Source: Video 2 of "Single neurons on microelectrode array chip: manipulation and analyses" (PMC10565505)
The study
The authors build a transparent chip of 8 × 8 independently controlled indium tin oxide microelectrodes, each exposed through a small microwell, under a cross-shaped microfluidic channel with a conductive plate in its roof. A high-frequency alternating voltage between electrode and plate makes a non-uniform electric field, intended to draw cells to electrodes by positive dielectrophoresis. Lowering or disconnecting an electrode's voltage is meant to release its cell into the flow, whose direction can be changed.

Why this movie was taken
It belongs to the tests of cell positioning on the chip. It is a single transmitted-light view of part of the array, without fluorescent markers; the regular grid of small dark-rimmed spots is the electrode/microwell sites. Cells are in a sucrose and albumin buffer. The cell type is not stated for this file; it is probably 293T, the line used for the transfer tests. Frame interval, playback speed and scale are not given.

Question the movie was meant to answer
How do cells on the array behave when the electrode voltages are switched individually under flow, and how do the positions of different cells relate over time?

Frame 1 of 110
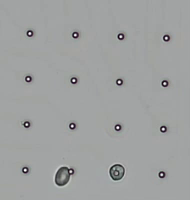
Two living cells, probably 293T, sit in suspension over an array in which each microwell exposes one electrode. A cell in this state has no established adhesions, so flow can carry it. Its lipid membrane is a thin insulator around an ion-rich cytoplasm, while the sucrose buffer conducts poorly. At a suitable high frequency the field couples through the membrane, the cell polarises more strongly than the buffer, and it is drawn toward the strongest field, at the microwell mouth. This positive dielectrophoresis works against drag from the flow, and lowering the voltage should let drag win. The experiment asks whether individual cells can be held, released and moved independently this way.

At the start, only two sites of the bottom row are occupied. One nearly round cell is centred over its microwell, which shows through its body, as expected for a cell held at the field maximum. Its neighbour is oval and touches its microwell only at one edge, so it may be weakly held, pulled aside by flow, or arriving. Its elongation could reflect stretching by field or drag, or simply its own shape. A still frame shows neither voltage nor flow, so trapping is inferred from position. Smooth, unbroken outlines suggest both cells are intact.

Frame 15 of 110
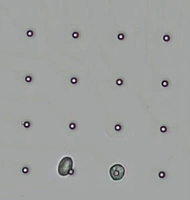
The oval cell has begun to move while its round neighbour stays put, so the force balance differs between the two. Through frame 14 the picture is essentially a still, so those frames carry little or no elapsed time: they cannot show that the oval cell was resting at its microwell, and it may have been held, passing or still arriving. By frame 15 it has shifted about two-fifths of its length toward the next row and slightly sideways toward its well, so its trailing end, rather than its leading end, now overlaps the well.

It kept its oval outline and its tilt over this step, so its elongation is probably its own shape rather than stretching by drag. Flow probably carries it past a well whose electrode is weak or off, but an electrode ahead could also be pulling it, and no switch is visible. The round cell, still centred, is probably held by its own field, although sticking to the surface would look the same.

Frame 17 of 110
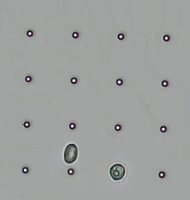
The oval cell has now left its microwell and is crossing open surface toward the next site in its column, so whatever restrained it has been overcome. It first moved sideways as well as forward, bringing its trailing end over the well. It then lost contact and travelled almost straight along the column, reaching roughly two-fifths of the way to the next well. Its long axis turned about 12 degrees, closer to the direction of travel, so it swung slightly as it came round the well.

The sideways shift suggests a lingering pull from the old site combined with flow, or attraction from the electrode ahead. The cell has not clearly sped up toward the next well, so the frames do not separate these. It stays elongated away from the old well, which supports an intrinsic shape, though drag or field could contribute. The round cell has not moved, consistent with separate electrode control, with sticking still possible.

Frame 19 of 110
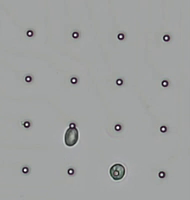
The oval cell has completed most of its hop and now meets the next microwell in its column with its leading end. It covered nearly two-fifths of the spacing in two frames, more than in the two frames before, but the second step was shorter than the first. Its pace is therefore uneven rather than steadily rising as its tip closes on the well. A strong pull from the electrode ahead should accelerate a cell on approach, so drag from flow probably did much of the carrying, though some attraction is possible. The shorter last step could mean friction at the well rim or uneven frame timing; one step cannot settle this.

Leading end at the well is also roughly how this cell sat at its first site; whether it stops here is not yet shown. Its oval outline and tilt are nearly unchanged during transit, further favouring an intrinsic shape. The round cell remains centred, so the transfer has not disturbed its neighbour.

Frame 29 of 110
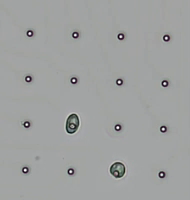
The oval cell has been captured by the next microwell. It moved forward about another quarter of the row spacing in one frame, the longest step of the hop, and was at rest by frame 20 with the well beneath its body, where it stayed almost unchanged through frame 28. A long last step followed by an abrupt stop over the well suggests that this electrode is on, pulling the cell in at short range and then balancing drag; uneven frame timing could account for part of the step. My earlier idea that flow did much of the carrying still holds for the open stretch. Its pale, featureless interior became darker and sharper on capture, probably because the cell was pulled down toward the array plane.

A small drifting particle enters by frame 27 and moves along the column in the same direction as the hop, nearly two-fifths of a row per frame, while both cells are still at rest. So fluid moves late in this hold, supporting flow as the carrier and local holding of both cells.

At frame 29 the round cell slips the same way, leaving its well under its trailing part, so permanent sticking is unlikely. Its electrode may have been weakened, but the oval cell also edges forward slightly, so stronger flow could contribute.

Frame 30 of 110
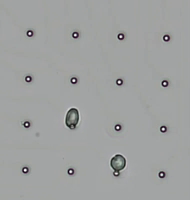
Both cells are now being carried off their microwells together, so the forces holding them have been weakened, or overcome by flow, at the two sites at almost the same time. The round cell advanced about a sixth of the row spacing, leaving its well just outside its trailing edge, while the oval cell moved a little less and keeps its trailing end on its well. This shared motion weakens my earlier emphasis on the round cell's electrode alone: both voltages may have been lowered, or the flow may have strengthened.

The drifting particle covered about half a row spacing in the same direction. It is blurred, so it probably rides higher in the channel, where flow is faster than near the floor; its lead need not mean the cells are still held.

The round cell narrows to a short neck at its well, perhaps membrane still attached or drawn by residual field, though refraction between two close edges could look similar. Both interiors have become paler, as during the hop, suggesting slight lift.

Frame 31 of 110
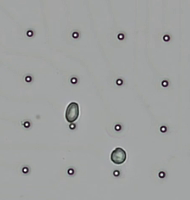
Both cells are now free of their microwells and are drifting together in the flow, so neither old site is holding them strongly. The round cell has cleared its well by a visible gap, and the oval cell has just slipped off, its trailing end still touching the rim. Each advanced roughly a seventh of the row spacing along its column, the round cell slightly more. The round cell's step is close to its previous one, as expected for drag from a steady flow rather than a growing pull from the next electrode.

The round cell's neck has gone, leaving a smooth, round outline without a visible tether. The neck was therefore either refraction between two close edges or a brief deformation that recoiled elastically; lasting membrane attachment is now unlikely. The drifting particle still outruns both cells but has not sped up, giving no sign that flow is strengthening now. That modestly favours lowered voltages at both sites, though an earlier flow increase remains possible.

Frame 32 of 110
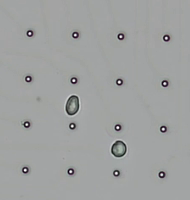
Both cells are now drifting freely at the same pace, each carried about one-sixth of the row spacing along its column. The oval cell has cleared its old well, and the slight lag it showed while its tail touched the rim has gone, so contact or residual field there may have been slowing it. Equal steps by cells of different shape, with their separation preserved, fit one shared flow carrying both near the floor better than two separate electrode pulls.

The round cell is just past midway to its next well but has not clearly sped up, so any attraction ahead is still weak compared with drag, or that electrode is off. The drifting particle moves about two and a half times farther than the cells, consistent with faster fluid above them.

The oval cell keeps its tilt rather than tumbling. The round cell's interior pattern shifts slightly, which could be gentle rolling in shear, though focus could also explain it.

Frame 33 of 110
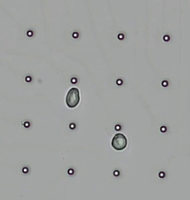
Both cells are still being carried by one shared flow, and neither has yet been visibly captured by the electrode ahead. Each advanced about another sixth of the row spacing, matching the other cell and its own previous step, so their separation is preserved. Both leading edges are now just short of their next microwells, yet neither cell has sped up. The round cell also keeps its small sideways offset instead of being drawn toward its well's centre. Any dielectrophoretic pull is therefore still small beside drag, because those electrodes are off or their fields, which fall steeply with distance, do not reach this far.

The round cell has become slightly egg-shaped, narrower toward the well, and its internal texture has shifted. This may be early stretching by the field, but a slightly irregular cell rolling in shear near the floor would look the same. The oval cell keeps its tilt, and the drifting particle still moves roughly 2.4 times as far, so the flow appears steady.

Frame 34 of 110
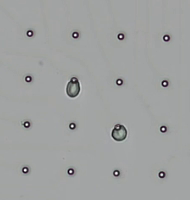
Both cells now appear to feel an extra pull from the electrodes ahead as their leading ends reach the microwells. The oval cell and the round cell each advanced about a fifth of the row spacing, up from roughly a sixth. The drifting particle covered about the same distance as before, so a faster flow is an unlikely cause. Dielectrophoretic attraction that rises steeply near the well fits better. Of the two explanations left open at frame 33, limited reach of the field is now favoured over electrodes being off, although a small change in cell height could also alter the speed.

The oval cell's long axis keeps the tilt it had in open flow, so there is no clear sign of the field aligning it. The round cell keeps its sideways offset, meeting the well with one shoulder, so any pull has not yet centred it. Its apparent notch is probably well optics seen through the cell edge rather than membrane drawn into the well. Neither cell has been shown to stop, so capture remains unproven.

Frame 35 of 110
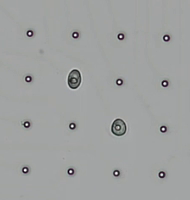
Both cells are now seated over the next microwells, and the electrodes there are probably capturing them. The oval cell advanced about a fifth of the row spacing and the round cell only about an eighth, ending their matched motion. The round cell's well now lies near its centre, and the oval cell's lies just behind its middle.

The drifting particle covered only about a quarter of the row spacing. It made an equally short step at frame 29 and made it up with a long one at frame 30, so this may be a shorter interval between frames rather than weaker flow. In either case the oval cell kept its full step while the particle's shortened, which supports an added pull from the electrode. Both cells also shifted slightly sideways toward their wells, as attraction to a field maximum would produce.

Their interiors became darker and sharper, as at the oval cell's first capture, so they probably dropped toward the array. The round cell is egg-shaped, narrower downstream; its notch has gone, supporting the optical reading. One frame cannot show whether either cell has stopped.

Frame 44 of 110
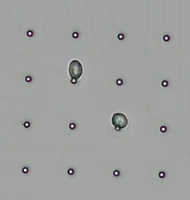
The microwells captured both cells against flow, then let them go almost together. Both were nearly at rest by frame 36, while the drifting particle crossed almost a full row spacing between frames 35 and 37, its usual pace on average, so flow had not weakened. Cells stopping while nearby fluid moves is good evidence for electrode holding at the start of this hold; the particle then leaves, so flow is not shown for the rest. The oval cell settled with its well under its trailing part and the round cell with its well just behind its middle, probably where the field's backward pull balances drag.

The holds are not rigid. The egg-shaped round cell turned in place by about 40 degrees between frames 35 and 43, roughly 5 degrees per frame, while keeping its outline. The oval cell turned more slowly the same way, losing its remaining tilt. The cells were therefore held without firm adhesion, as expected for a field trap. Flow pushing on irregular bodies could turn them, as could an electrical torque.

At frame 44 the oval cell moves about a seventh of the row spacing and the round cell about a tenth, bringing their trailing edges onto the wells. Their paired release again fits lowered voltages at both sites, although a flow surge is not excluded now that the particle has left. The round cell's knob at its well resembles the earlier short-lived neck and need not be a tether.

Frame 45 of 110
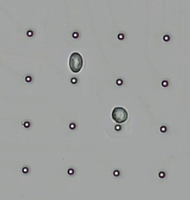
Both cells have now escaped their microwells completely and drift in the shared flow. The oval cell advances about a sixth of the row spacing, slightly more than in its first step off the well, and leaves a clear gap behind it, while the round cell covers about an eighth and has only just cleared its rim. The oval cell's pace matches the earlier paired drift, so a flow surge is a less likely cause of this release. Lowered voltages at both sites fit better, assuming the cells ride at similar heights. The round cell is still slightly slower, probably because it left its well later and felt rim friction or residual field for longer.

The round cell's knob has vanished, leaving only a blunt trailing point, so no lasting tether is visible. The oval cell's tapered tail has rounded into a nearly symmetrical end. That could be elastic recoil once the local pull ended, or the loss of overlap with the well's optics. Its persistent elongation off the well again favours an intrinsic shape.

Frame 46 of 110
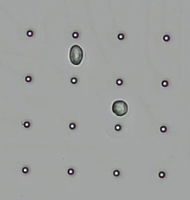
The shared flow now carries both cells at nearly the same speed, so the old sites have lost their grip on the round cell too. The oval cell repeats its step of about a sixth of the row spacing. The round cell speeds up from about an eighth to just under a sixth and opens a clear gap behind it. This recovery with distance supports rim friction or residual field as the cause of its slower start, as when the oval cell cleared its well at frame 32.

The oval cell's leading end is now within about a seventh of the row spacing of its next microwell, yet it has not sped up. That again fits a short-range pull, though this electrode could still be off.

The round cell's trailing point has softened, perhaps through relaxation or slight rolling. The oval cell's trailing end is slightly lopsided again, away from any well, so its symmetry at frame 45 was probably a matter of orientation or optics rather than elastic recoil.

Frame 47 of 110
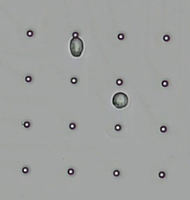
The oval cell has reached the next microwell with its leading end, but the shared flow still accounts for most of its motion. It advanced a little over a sixth of the row spacing, only marginally more than the round cell, which remains in open surface short of its own well. So contact with the well brings little or no extra speed, unlike the clearer gain at frame 34. Either this electrode's pull is still weak or off, or the cell has only just entered its short reach. Nor does the cell shift sideways toward the well's centre.

The oval cell's leading end now tapers into a short neck at the rim. Field stretching could do this, but earlier necks vanished once the cells moved clear, so overlapping edges are at least as likely. The round cell has become more nearly circular, its trailing point almost gone, consistent with relaxation or slight rolling away from any well. Capture is not yet shown for either cell.

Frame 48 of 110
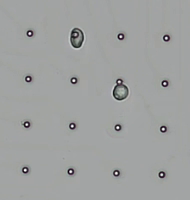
The shared flow is carrying the oval cell over its next microwell while the round cell just reaches its own. Both advance nearly a fifth of the row spacing, slightly more than before. Because the round cell, which began short of its well, gains almost as much as the oval cell, a small rise in flow could explain both steps. Short-range attraction at each well remains possible, and no drifting particle is available to separate the two.

The oval cell's well now shows through its leading half, off to one side, and the cell has not shifted toward it, so it is not yet centred or shown to be held. Its interior is darker and sharper, as at earlier captures, which may mean it is being pulled down toward the array.

The oval cell's neck disappeared once the cell overlapped the well, while a similar neck appeared as the round cell touched its rim. That favours refraction between close edges over membrane stretching.

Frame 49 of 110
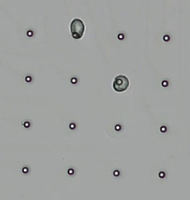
The shared flow still dominates, carrying the oval cell across its microwell and the round cell onto its own, with neither visibly slowed. Each advances about a fifth of the row spacing, nearly the same as before, although they are at different stages of the crossing. The oval cell's well has passed from under its leading half to its trailing end, while the round cell's now lies near its centre. Equal steps at such different positions favour slightly faster flow over strong local pulls, though a forward pull followed by a backward one could cancel within the oval cell's step.

Neither cell moves sideways toward its well, so attraction appears weak beside drag. The oval cell's position resembles its earlier holding position, so it could still stop here. Its interior is paler again, which weakens frame 48's suggestion that it was being pulled down. The round cell's neck vanished on overlap, further supporting refraction.

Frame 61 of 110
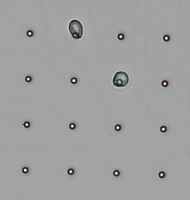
Both microwells did capture their cells, and the electric pull was strong enough to draw the oval cell back upstream. The oval cell overshot, then retreated by about a tenth of the row spacing over three to four frames, to rest by frame 53 with its well close to its middle, while the round cell first advanced slightly over its own well and stopped. Motion in opposite directions cannot come from one shared flow, so this is the clearest evidence so far of separate local fields; frame 49's reading of weak attraction was wrong, or the voltages rose just afterwards.

Both cells then kept their positions through frame 60. The oval cell sat more centrally than in the previous hold, so flow was probably weaker or its field stronger. It nevertheless turned about its well by roughly 8 degrees, in the same sense as in the previous hold, so its tilt is now opposite to the one it began with; the round cell did not visibly turn. The oval cell is thus held at a point but is not rigidly stuck. A seam and slight waist at its well disappear at frame 61, suggesting well optics or reversible deformation.

By frame 61 both cells edge downstream again, the oval cell two to three times as far. This may begin another paired release, though each still overlaps its well and resumed flow could shift them.

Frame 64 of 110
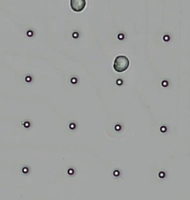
Both cells have been released completely, which confirms the tentative paired release at frame 61, but they no longer drift at a shared pace. The oval cell advances about a fifth of the row spacing per frame, passes beyond the last visible row and is half out of view. The round cell covers only about an eighth per frame, so their separation widens.

The round cell's pace barely changes from its well's rim to a clear gap beyond. Residual field or rim friction should fade with distance, as it seemed to at frame 46, so neither easily explains the slowness here. The round cell probably rides lower, in slower fluid or brushing the floor, or the oval cell has lifted. The oval cell's steady pace also argues against a growing pull from an unseen electrode ahead.

The round cell carries a small irregularity on one flank, perhaps a granule or small bleb. It stays on that side, so the cell is not visibly spinning in plane, though rolling about an axis across the flow remains possible.

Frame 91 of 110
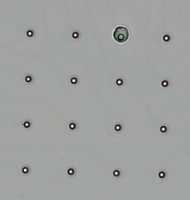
The last microwell in its column has captured the round cell and is holding it alone, while the oval cell has been carried out of view. The round cell drifted at about an eighth to a seventh of the row spacing per frame until frame 66, then jumped more than a quarter as its leading edge met the well, and was essentially at rest by frame 68. Nearly doubling its pace just before stopping fits a short-range electric pull at the well, which passive sticking or stopped flow would not give; uneven frame timing cannot be fully excluded because nothing else is moving in view. Its well lies slightly behind its centre, a position that fits a field pull balancing weak drag.

The hold is seen live only to about frame 74. From then on the picture is a repeated still, so the unchanged cell at frame 91 says nothing about a longer hold, adhesion or survival. Whether the flow still ran during the hold is not shown.

The cell's interior again became darker and more textured on capture, probably as it sank toward the array. It shows no spreading, swelling or large blebs in the live frames, so obvious membrane damage is unlikely. A shallow dent now sits on its downstream shoulder; if this is the earlier flank irregularity, the cell turned as it settled. The oval cell's fate beyond the view is unknown.

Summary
Two suspended cells, probably 293T, moved as a balance between flow drag and, most likely, short-range positive dielectrophoresis at each microwell. A field at a suitable frequency polarises a cell more than the poorly conducting buffer, drawing it toward the strongest field; HEK cells in sucrose medium behave this way at 200 kHz [PMC3988152].

Both cells began in the same row. The opening picture is a still through frame 14. Between frames 14 and 20 the oval cell hopped one row and was captured while the round cell stayed put. From frames 29–30 both were released and drifted at a nearly shared pace, then were held at the next wells from about frame 36 to 43, turning slowly in place. They were released again at frame 44. The oval cell then overshot its well and was drawn back upstream by frame 53, and both kept their positions through frame 60. Released from frame 61, the oval cell was leaving view by frame 64. The round cell sped up into the last well in view and was at rest by frame 68. It is seen held until about frame 74; after that the movie repeats a still.

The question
The movie answers this partly. Cells are held, released and recaptured repeatedly, and one can move while its neighbour stays (frames 15–20). The best evidence for local fields is cells at rest while a particle drifts past (frames 27–28 and 36–37), the oval cell's upstream retreat between frames 49 and 53, which began as the round cell advanced, and the round cell's near-doubling of pace as it reached its last well (frame 67).

The first hop put the oval cell one row ahead. That offset was largely kept through two paired moves (frames 29–36 and 44–53), then the gap widened by frame 64 as the cells drifted at different speeds.

Voltage and flow are not displayed, so individual switching is inferred. Paired releases could include flow changes. Flow is directly shown only while the particle is in view (frames 27–37), and the still ending gives no information on how long the last hold endured.

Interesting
The oval cell stays about one and a half times as long as wide on wells and in open flow (frames 17, 28, 33, 46, 55). This suggests an intrinsic shape, perhaps an uneven cortex or a cell-cycle stage. I am fairly confident that it persists, but unsure of the cause. Actin and DNA labels, with field and flow off, would test it.

Held cells turn while staying over their wells. The round cell turned about 40 degrees at near-constant outline in frames 35–43, and the oval cell, steady in its first hold, turned in the same sense in its later two. I am confident of the turning, not of its cause. Flow pushing on an irregular body could do it. In other work HEK cells near electrode edges self-rotate in a non-rotating field, but close to the crossover frequency and about an axis lying along the surface [PMC3988152]. Holding a cell with flow stopped, at several frequencies, would separate these. Turning of an irregular cell may also explain why the round cell is egg-shaped on one well (frame 35) and in open flow (frame 65), yet nearly circular in flow (frame 47) and when last held (frame 70); field deformation is less likely because its shape does not follow the holds.

The cells drift together at frames 32–33 but at different speeds by frame 64, perhaps because their heights or brief contacts with the floor differ. Interiors often darken and sharpen at wells and pale in transit, which fits height changes but could be optical. My confidence is moderate. Tracking height alongside flow beads, on adhesive and non-adhesive floors, would test this.

